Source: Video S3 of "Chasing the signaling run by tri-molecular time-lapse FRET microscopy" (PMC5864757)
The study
The authors use time-lapse Förster resonance energy transfer (FRET) microscopy to follow interactions among three fluorescently tagged proteins in living cultured cells. Energy is designed to pass from ECFP to EGFP and then to DsRed when the tagged proteins are within nanometres of each other.

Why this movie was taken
It is one of a set comparing normal and dominant-negative proteins. COS7 monkey kidney fibroblasts transiently express ECFP-IκBα, EGFP-ERK and DsRed-monomer-dnWWOX (a dominant-negative WWOX), and are treated with IoP (calcium ionophore A23187 plus phorbol myristate acetate). The single panel is a pseudocolour signal map on black; the printed colour bar reads DeltaF/F [Pixel], from -1 (black/purple) to 64,535 (yellow/white). In the FRET analysis, signal is corrected for background and spectral bleed-through. Boxes ROI 1 (green) and ROI 2 (magenta) are software regions; what they enclose is not stated. Printed clock (read as min:s) runs from about 0 to 1200 min (20 h) over 81 frames, about 15 min apart if evenly spaced. Scale bar 50 µm.

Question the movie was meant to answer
With dominant-negative WWOX in place of normal WWOX, does the three-protein FRET signal change over time after IoP, and if so when and where?

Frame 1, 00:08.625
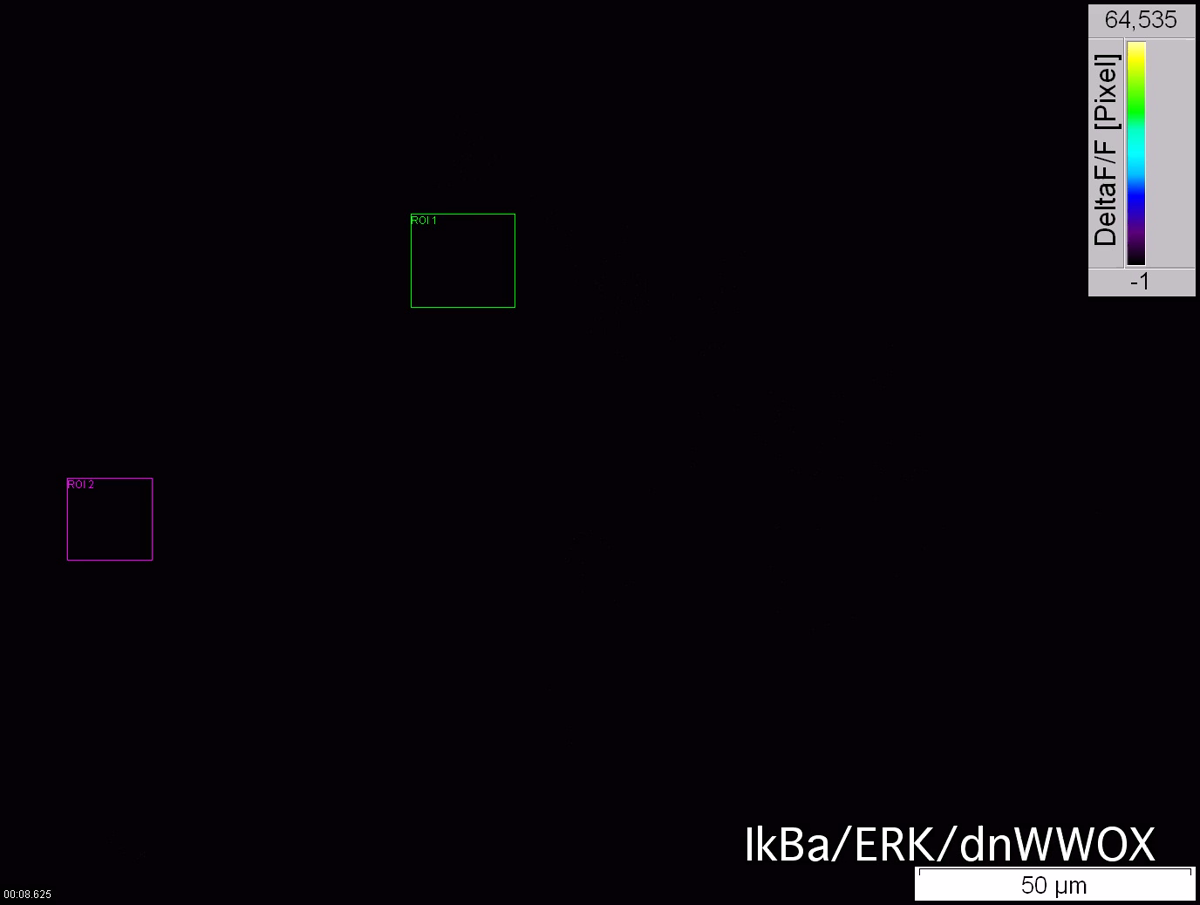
COS7 fibroblasts here carry three tagged proteins whose physical association is the thing being measured. IκBα normally holds NF-κB inactive in the cytoplasm. ERK is the final kinase of the Raf-MEK cascade. WWOX is a tumour suppressor and adaptor whose WW domains bind partner proteins, and work from this field places it in a complex with IκBα and ERK. The dominant-negative form is expected to interfere with normal WWOX function, perhaps by occupying partners without passing on the signal.

IoP pushes on this network from two sides: A23187 lets calcium into the cytosol, and PMA activates PKC. In many cells PKC drives ERK activation and can also promote IκBα phosphorylation and degradation. The experiment asks whether the three proteins still come together, within nanometres, when WWOX is defective.

About 9 seconds into the record, the cells show no detectable three-protein FRET: the map sits at the floor of its scale everywhere, including both measured regions. This does not show that cells or proteins are absent, since the map displays neither. It may also not prove the proteins are apart, because a ΔF/F map could be blank at the start simply because this frame serves as its baseline.

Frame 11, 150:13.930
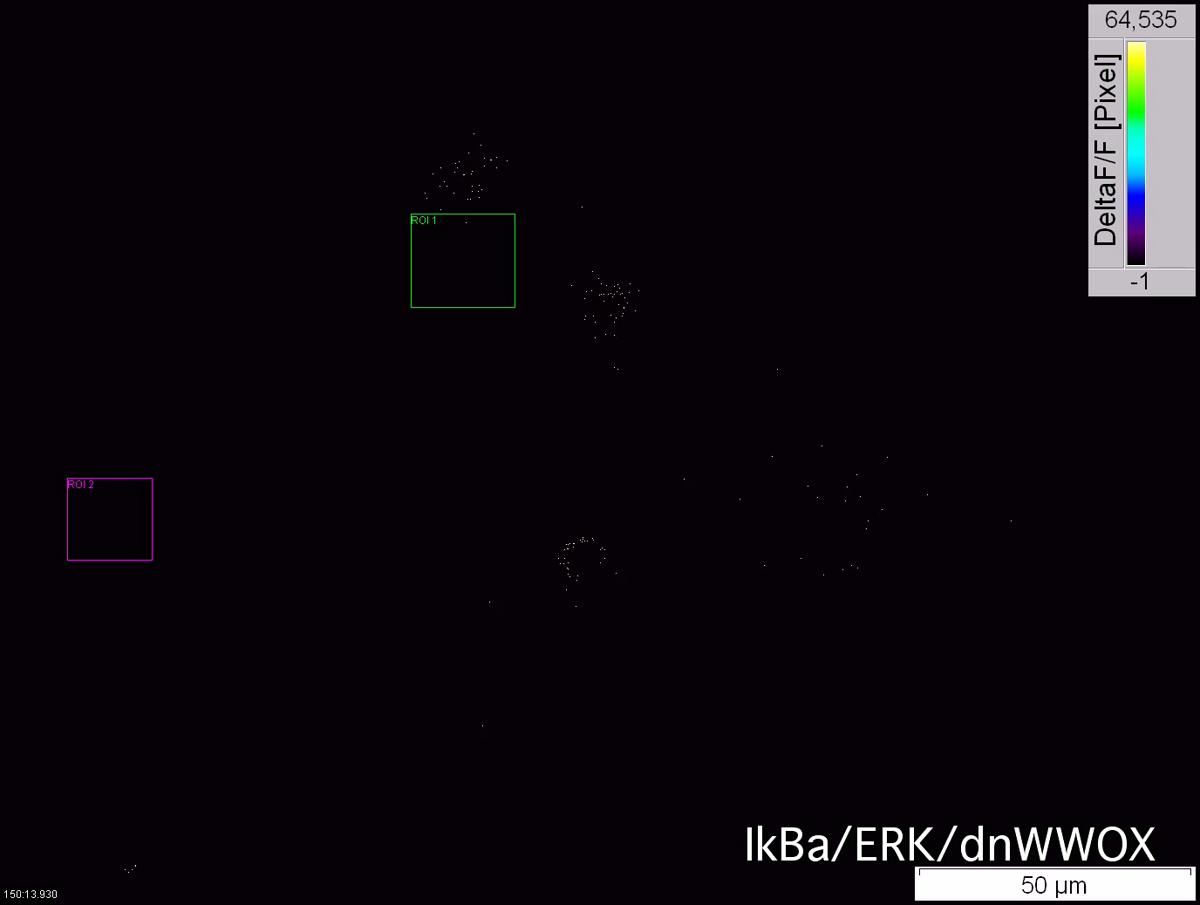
The COS7 cells stay at the map's floor at 15 and 30 min, then at 45 min IκBα, ERK and dnWWOX give a sparse FRET-map signal in several cells at once, fluctuating to only slightly fuller by 150 min. It falls in compact clusters about 10 µm across, close to the size of a nucleus or perinuclear zone, plus a looser, roughly cell-sized scatter. One cluster forms an arc around an empty centre, perhaps cytoplasm beside a nucleus, though no nuclear marker shows this; a smaller arc lies far off at the field margin.

The clusters stay in place while their individual points rearrange. This would fit brief or scarce contacts in cells expressing all three proteins, but also pixel noise where fluorescence is bright enough to produce a ratio. The sudden onset is a poor guide to how fast the cells respond. PKC and calcium signalling usually act within minutes, and the companion normal-WWOX movie also steps up at its fourth frame after three faint ones. The first three time points probably serve as the baseline, or precede the drug.

Both measured regions remain essentially empty. So far, dnWWOX cells show no strong or spreading three-protein complex.

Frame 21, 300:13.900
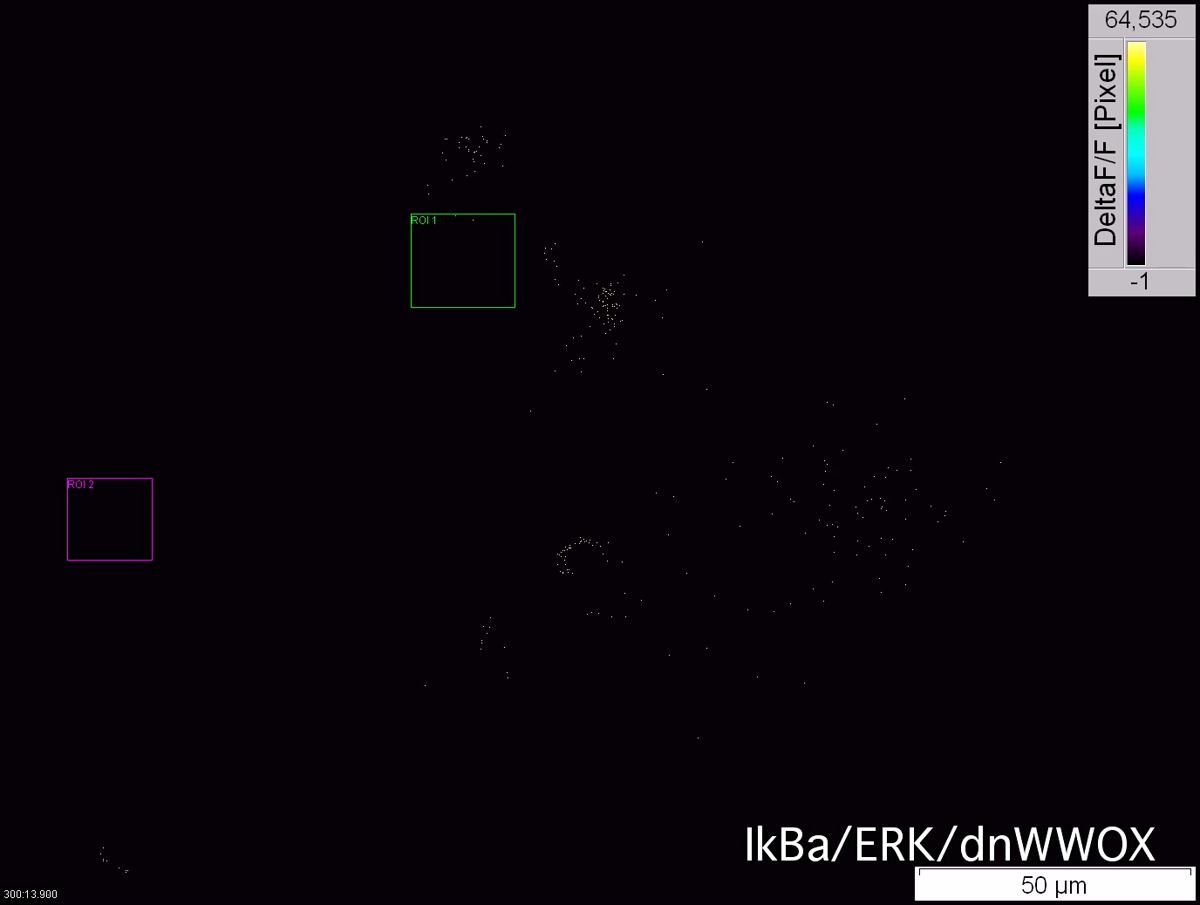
The three-protein signal persists in the same few COS7 cells through 300 min, but it fluctuates rather than building steadily. It is denser by 180 to 195 min, thins at 270 min and is partly restored at 300 min, so the fuller pattern now is not clear evidence of growing association.

The 270 min dip hits the compact clusters and the broad, cell-sized scatter together. IoP reaches every cell, so a shared response is possible. Yet separate cells losing and regaining complexes in step within about 30 min, hours after stimulation, seems less likely than a small focus or intensity shift moving pixels across the detection threshold.

The arc around its empty centre keeps its form throughout, which suggests a stable feature of that cell, perhaps where the tagged proteins are concentrated, rather than random noise. That still does not prove binding. Both measured regions stay almost empty, so five hours of IoP with dnWWOX has produced no strong, spreading complex.

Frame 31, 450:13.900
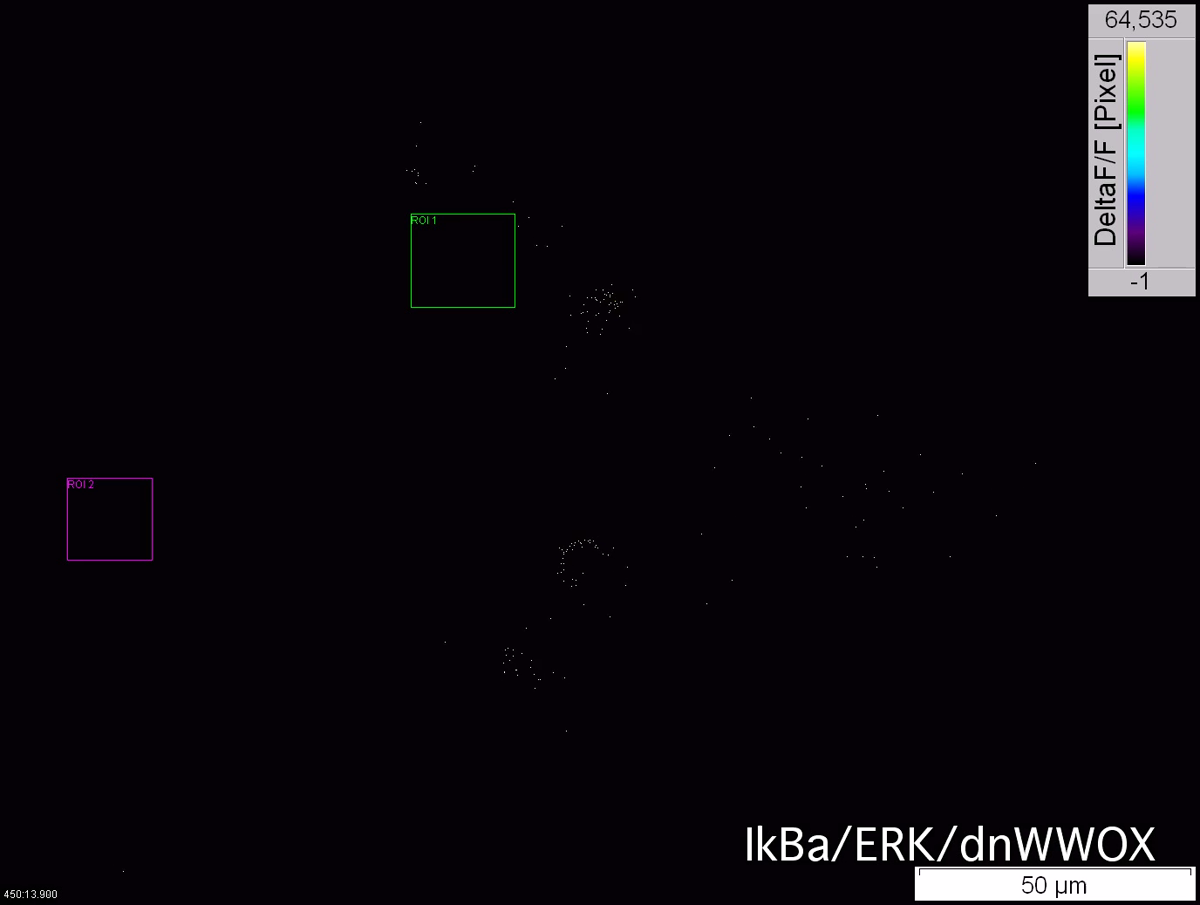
The three-protein FRET signal again collapses in all the COS7 cells together, nearly vanishing at 330 min, but is partly restored by 450 min. Such a synchronous loss, hours after IoP, strengthens the case for a focus or brightness shift over separate cells dissolving their complexes at once.

At 450 min the cells no longer match one another. The arc keeps its place and shape, and the cluster below it is denser than at 300 min and lies about 5 µm away. The broad scatter has thinned to roughly half, and the signal in the uppermost cell is sparser and displaced. Uneven changes like these are harder to blame on one shared shift. Cells may be crawling, reshaping or changing their levels of tagged protein, although local association could also differ.

Both measured regions remain empty, so 7.5 h with dnWWOX still shows no sustained growth of the complex.

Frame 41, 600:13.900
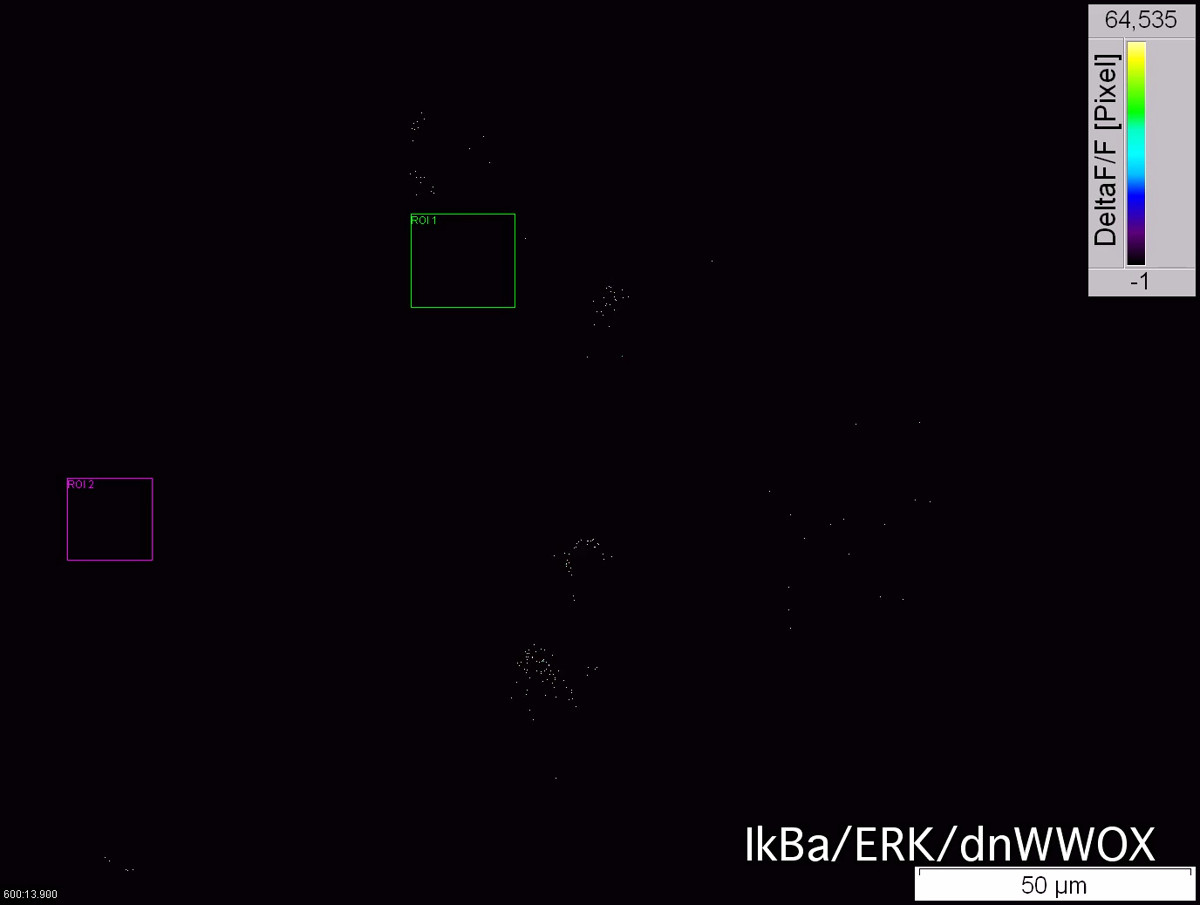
The cells now diverge clearly. The COS7 cell below the arc gains three-protein FRET signal in a step, about fourfold between 495 and 510 min while its compact neighbours barely change, and at 600 min it still holds about three times its 450 min level. Meanwhile the cell near ROI 1 falls to roughly half and the broad scatter thins again. Because these changes run in opposite directions, a field-wide focus or brightness shift, the likely cause of the earlier joint dips, cannot explain them alone. Such a shift probably does explain a one-frame peak at 555 min, when every cell rises together and then drops.

Something in the cell that gains signal has probably changed. IκBα, ERK and dnWWOX may be associating more there, but the cell could also be contracting, thickening or moving into place, which would concentrate its tagged proteins, or making more of them. A step more than eight hours into the record does not look like the first burst of PKC and calcium signalling. The map cannot separate these possibilities.

The arc stays in place but is somewhat sparser. Both measured regions remain empty, so at 10 h any gain with dnWWOX is confined to single cells.

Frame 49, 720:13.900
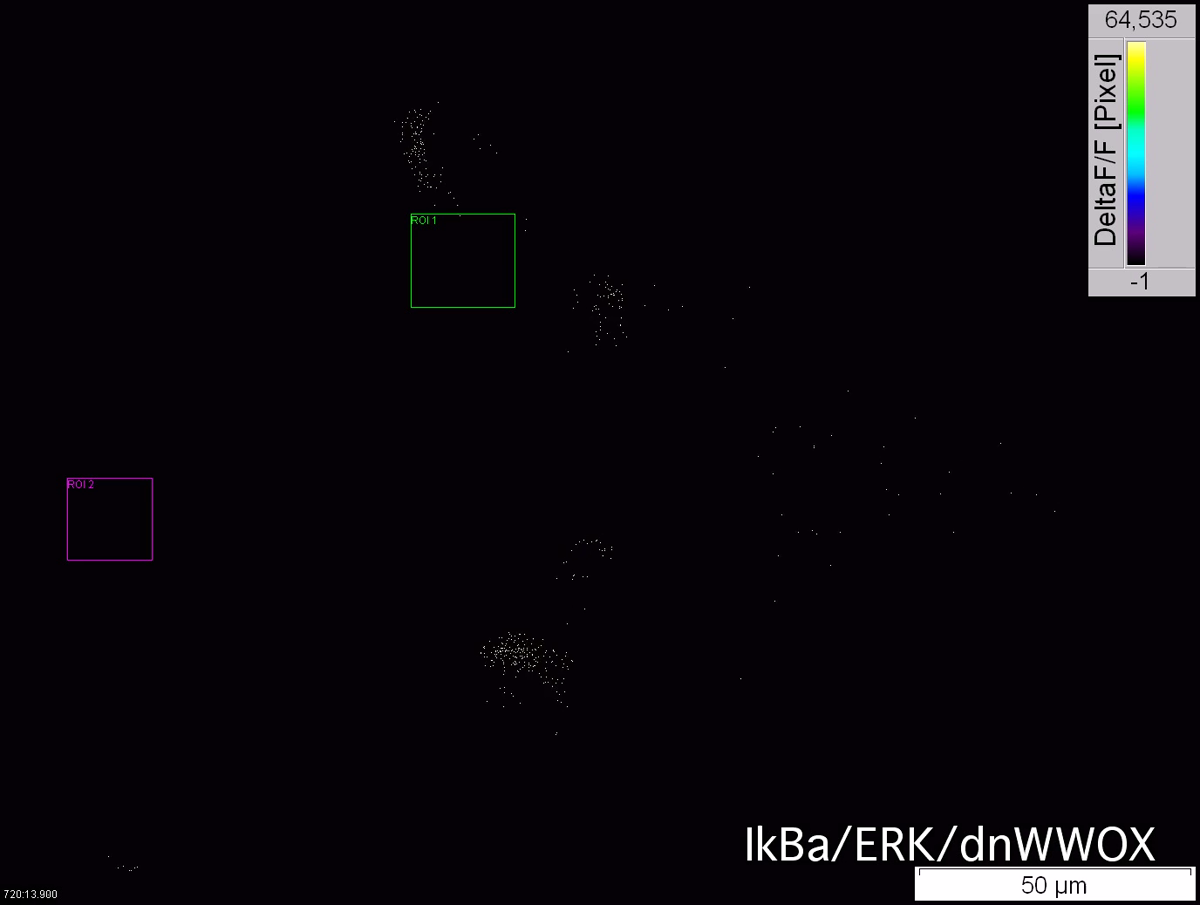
Three COS7 cells now gain three-protein FRET signal while the arc cell does not. The cell below the arc ends nearly threefold higher, but not steadily: it rises by 630 min, stalls until about 690 min, then climbs sharply to 720 min. Its dense part shifts about 4 µm and widens into a band with a sparser trailing side, so this cell is probably moving or reshaping as its signal grows. The cell near ROI 1 recovers early, which makes the loss noted at 600 min temporary, and then fluctuates. The uppermost cell fills in mainly after 660 min.

The last 15 min lift the cell below the arc, the uppermost cell, the cell near ROI 1 and the broad scatter together, so part of that jump is probably a shared focus or brightness change. The earlier staggered timing and the nearly unchanged arc argue against it as the sole cause. Association of IκBα, ERK and dnWWOX may be increasing cell by cell. Continued production of the tagged proteins, or cell thickening under prolonged IoP, could do the same.

Both measured regions remain essentially empty. At 12 h, the gain is clearer but still local.

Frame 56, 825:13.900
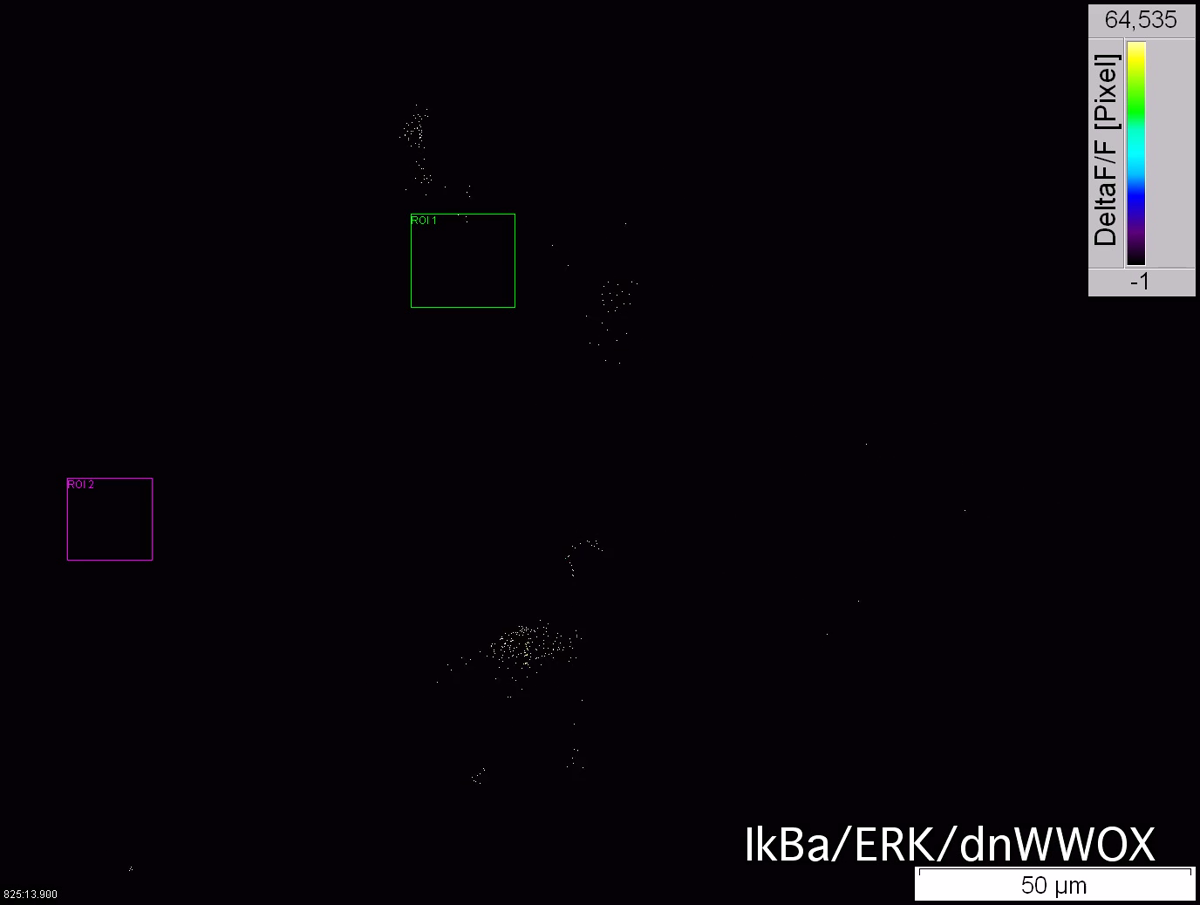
The COS7 cells split further: the cell below the arc holds the three-protein FRET signal it gained, while other cells lose theirs. Its dense region stays about as rich in signal as at 12 h, so the climb has levelled off. From about 750 min, small patches also appear and persist roughly 20 µm away, with sparse points to one side from 780 min. These could be the periphery of this spread cell, as it extends or moves tagged protein outward, or neighbouring cells just crossing the detection threshold.

The uppermost cell and the cell near ROI 1 fall to about half, so their gains at 12 h were temporary. The broad scatter shrinks unevenly to a few points. Bleaching, lower expression or cell flattening could cause this as readily as loss of IκBα-ERK-dnWWOX contacts. The arc flickers but persists. Apart from a few points at the edge of ROI 1, both regions are empty, so IoP still produces no general rise.

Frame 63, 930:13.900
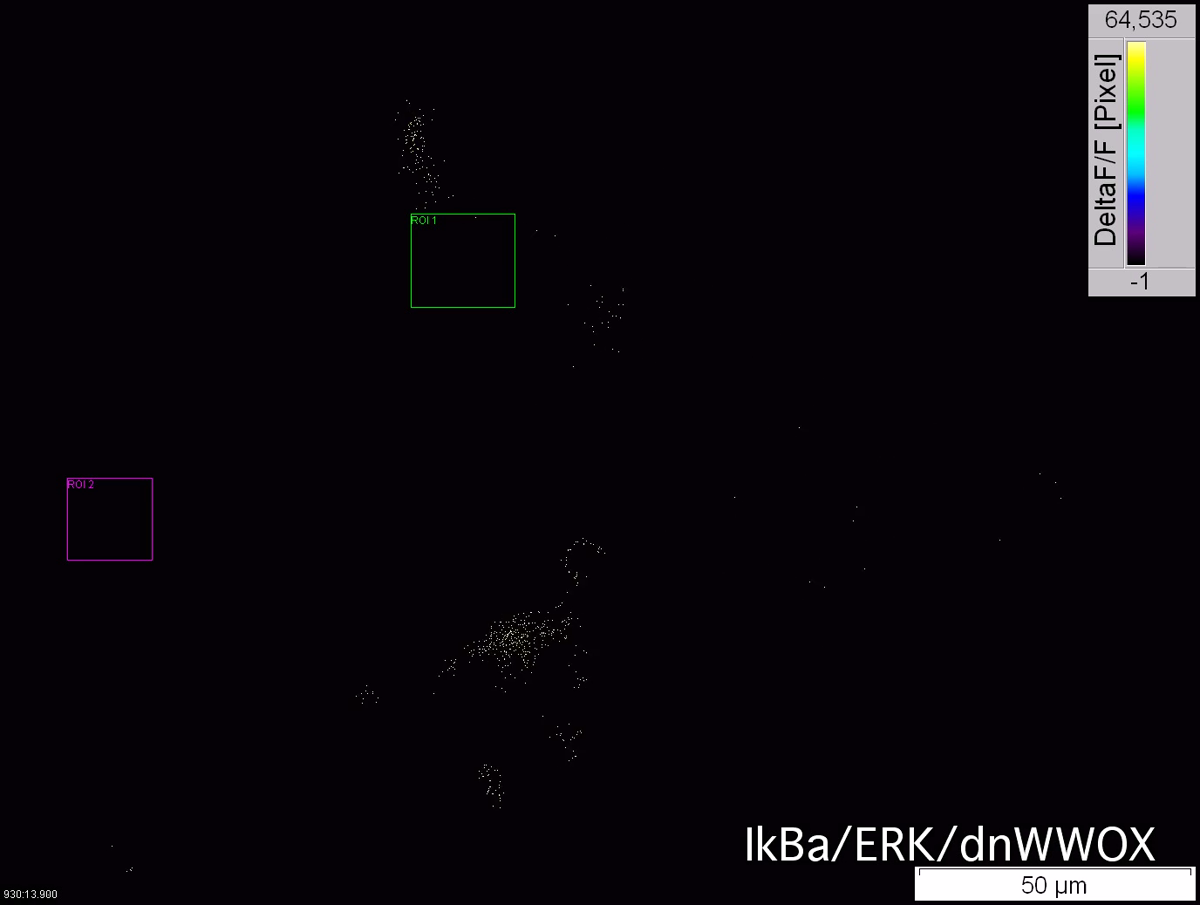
The COS7 cell below the arc resumes its rise in three-protein FRET signal, so the levelling-off noted at 825 min was only a pause. Its signal jumps by about 40% at 840 min and drops again at 855 min. The uppermost cell makes the same brief excursion and the cell beside ROI 1 joins the drop, again suggesting a focus or brightness shift. From 870 min the rise is more sustained, and by 930 min the cell exceeds even that one-frame peak.

The outlying patches below it gain signal too, the lower one several-fold, mostly from 900 min, and another patch emerges to one side, over 20 µm away. Sparse points now run from the arc past the dense region toward these patches. Arc, dense region and patches may therefore belong to one spread cell or to touching neighbours, making the earlier separate "arc cell" uncertain. IκBα, ERK and dnWWOX could be associating over a wider area, but accumulating tagged protein or local thickening would also lift more pixels above threshold.

The uppermost cell returns to its 12 h level by 930 min, while the cell beside ROI 1 and the broad scatter stay sparse. Both measured regions remain essentially empty, so the gain is still local.

